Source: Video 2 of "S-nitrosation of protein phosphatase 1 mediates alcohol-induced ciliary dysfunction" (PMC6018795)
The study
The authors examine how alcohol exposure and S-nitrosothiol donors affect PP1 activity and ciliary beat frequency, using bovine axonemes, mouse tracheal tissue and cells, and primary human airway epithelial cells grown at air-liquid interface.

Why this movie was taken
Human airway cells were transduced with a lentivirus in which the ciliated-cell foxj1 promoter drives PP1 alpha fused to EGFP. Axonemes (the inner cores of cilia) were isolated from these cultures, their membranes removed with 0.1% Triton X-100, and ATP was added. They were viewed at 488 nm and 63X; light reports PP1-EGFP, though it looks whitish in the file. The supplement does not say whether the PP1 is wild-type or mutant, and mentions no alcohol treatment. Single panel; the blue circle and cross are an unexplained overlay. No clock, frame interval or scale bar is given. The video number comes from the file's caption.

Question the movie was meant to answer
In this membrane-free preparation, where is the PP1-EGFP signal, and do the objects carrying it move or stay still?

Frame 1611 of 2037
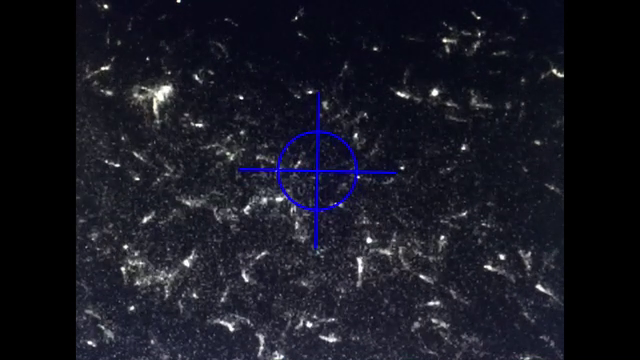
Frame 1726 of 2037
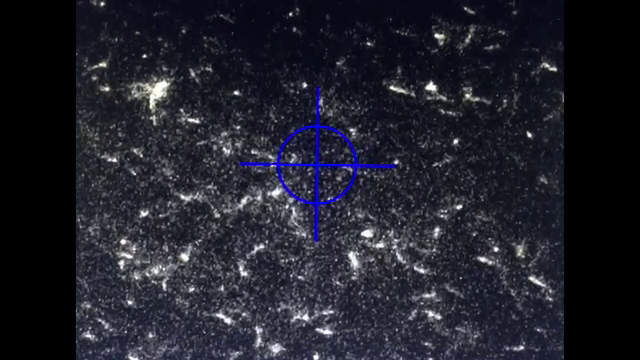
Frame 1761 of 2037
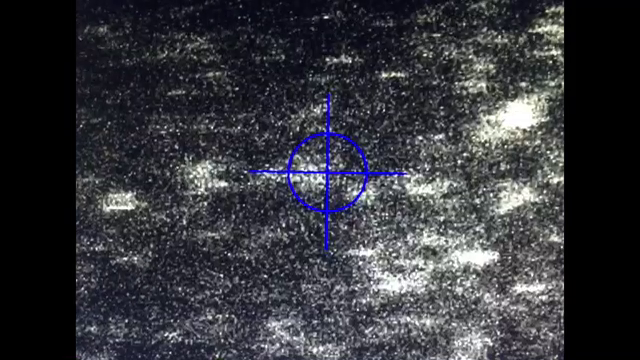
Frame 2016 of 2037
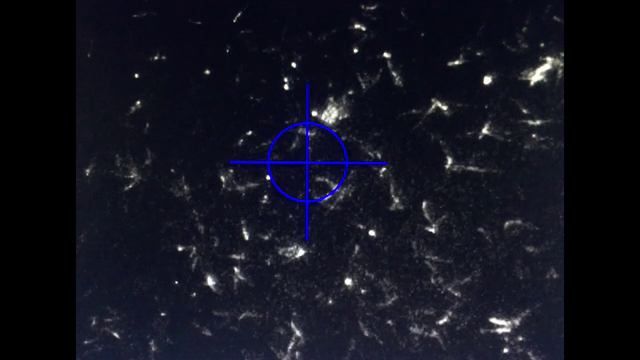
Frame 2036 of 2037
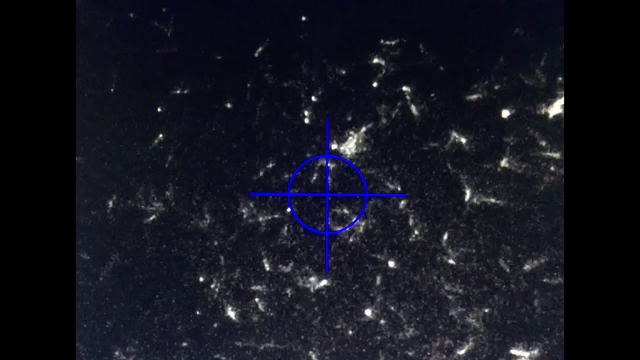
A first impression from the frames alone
A membrane-free axoneme carrying PP1-EGFP swings in a sustained cycle beside still neighbours. Seen: by the frame-by-frame notes, this piece alternates between an upper arch and a lower slanted bar about every 17 video frames for roughly ten cycles. A rod just below it and nearby puncta do not follow, so stage motion, focus and exposure are poor explanations. Shorter rhythmic runs occur in other patches (101-356, 857-937, 1226-1336, 1450-1726). Established: dynein bends demembranated axonemes when supplied with ATP. Inference: the piece is held at one end and beating. If so, bound PP1-EGFP is compatible with motility, and PP1 presence alone does not separate moving from still axonemes.

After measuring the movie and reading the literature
One tethered membrane-free cilium core beats repeatedly
One glowing cilium core out of 86 bright objects in its field, held at one end, swings through about ten regular cycles, as the authors say reactivated cilia do, but the microscope image refreshed too slowly to tell its true rate.

What cannot be tested comes first: the paper gives no no-ATP or dynein-inhibitor version of this movie, and its timing is limited by a slow filmed display. So the motor is inferred and the rate is unknown.

The observation is real. After aligning frames on the specimen, one faint labelled piece alternates between an upper arch and a lower bar for about ten cycles. Its rhythm is 17.3 video frames (R2 0.51; 0 of 300 shuffles as high) and is present in both halves of the run. Of 86 objects segmented in this patch, it is the only one with this rhythm. One end swings three times as far as the other (SD 3.6-4.5 px against 1.3 px), as expected for a filament held at its right end. Stage shift and brightness do not carry the rhythm.

Some measurements limit this. Neighbours drift slowly by 1-3 px and one adjacent piece has a weak hint of the rhythm; a second object passes the same threshold at 33 frames with a swing near 1 px. 'Still' therefore means 'without this rhythm'. Two other stretches of seven scanned hold a rhythmic piece near the sampling limit; five do not. The test finds the target in 27-28 frames but misses it in 15, so short runs remain untested. Supplementary Video 1 has no isolated axonemes.

The rate is not trustworthy. Image grain repeats in 7 of 44 sampled pairs, so I infer that the display renewed only every 4.6-4.8 video frames. At an assumed 30 frames per second the visible rhythm is 1.7 Hz, but 4.6 Hz would look identical, and the paper's human axonemes run at about 4-6 Hz. Blur does not decide it, and re-indexing by display image leaves only a marginal peak.

Beating by a tethered, ATP-reactivated axoneme is the best explanation, about 90%. It is also the paper's own point: the legend of Movie S2 says these axonemes were motile, Fig 4b shows the label on demembranated axonemes, and Fig 5c plots beat frequency. End-attached demembranated tracheal cilia beating on ATP are published, and only a small number reactivate. The beating piece ranks 56th of 86 in brightness, so it is not unusually labelled, but one piece cannot show what PP1 does. What remains new is one filament's trace and a timing warning. Interest is low.

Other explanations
1) Rate only: true slow beat against a faster beat folded down. For slow: some crisp arches with little lower trace. For folded: upper and lower outlines together in other images, and the paper's rates. Blur is undecided. About 40:60. 2) Thermal swinging of a tethered rod: about 5%; it gives no narrow peak in both halves, and folding does not make noise periodic. 3) Flow, vibration or focus cycling: about 2%; 85 of 86 objects lack the rhythm, though one adjacent piece has a weak hint. 4) Compression or display artefact: about 1%; the same objects share it. 5) Two overlapping pieces alternately blinking: about 2%; intermediate fans and the tapering swing argue against.

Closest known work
PMC6018795 (source, opened): the same movie and same claim of motile PP1-EGFP axonemes; differs only in not tracing single pieces. PMC6197291 (opened): single demembranated mouse tracheal cilia stuck to glass by one end repeat stable beating on ATP, 4.9 Hz in low-viscosity medium; same kind of event, differs in species, tip bead and no PP1. PMC11312401 (opened): isolated Triton-treated mouse tracheal cilia attached at one end; only a small number were reactivated; differs in species and 250 fps imaging. PMC12062082 (opened): bovine axonemes by SAVA at 85 fps, 2 Hz or below counted as nonmotile; differs in species and treatment. Left as new: one single-filament trace and the display-refresh warning, no new biology.

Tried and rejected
Stage drift, overlay jitter and brightness as the source: rejected. Frames between the kept ones: cannot be shown. Slow against folded beat from blur: undecided. Re-indexing by display image: weakened the peak. Rhythmic runs claimed at 857-937, 1226-1336 and 1450-1610: none above shuffled thresholds. Sensitivity check: cut to 27-28 frames the target is still found (R2 0.64-0.69 against 0.52-0.56), but with 15 frames it is missed (0.73 against 0.78). The 357-413 stretch (15 frames) is therefore not testable, and runs as short as 857-937 inside a longer stretch could be missed. Literature searches found no closer report.

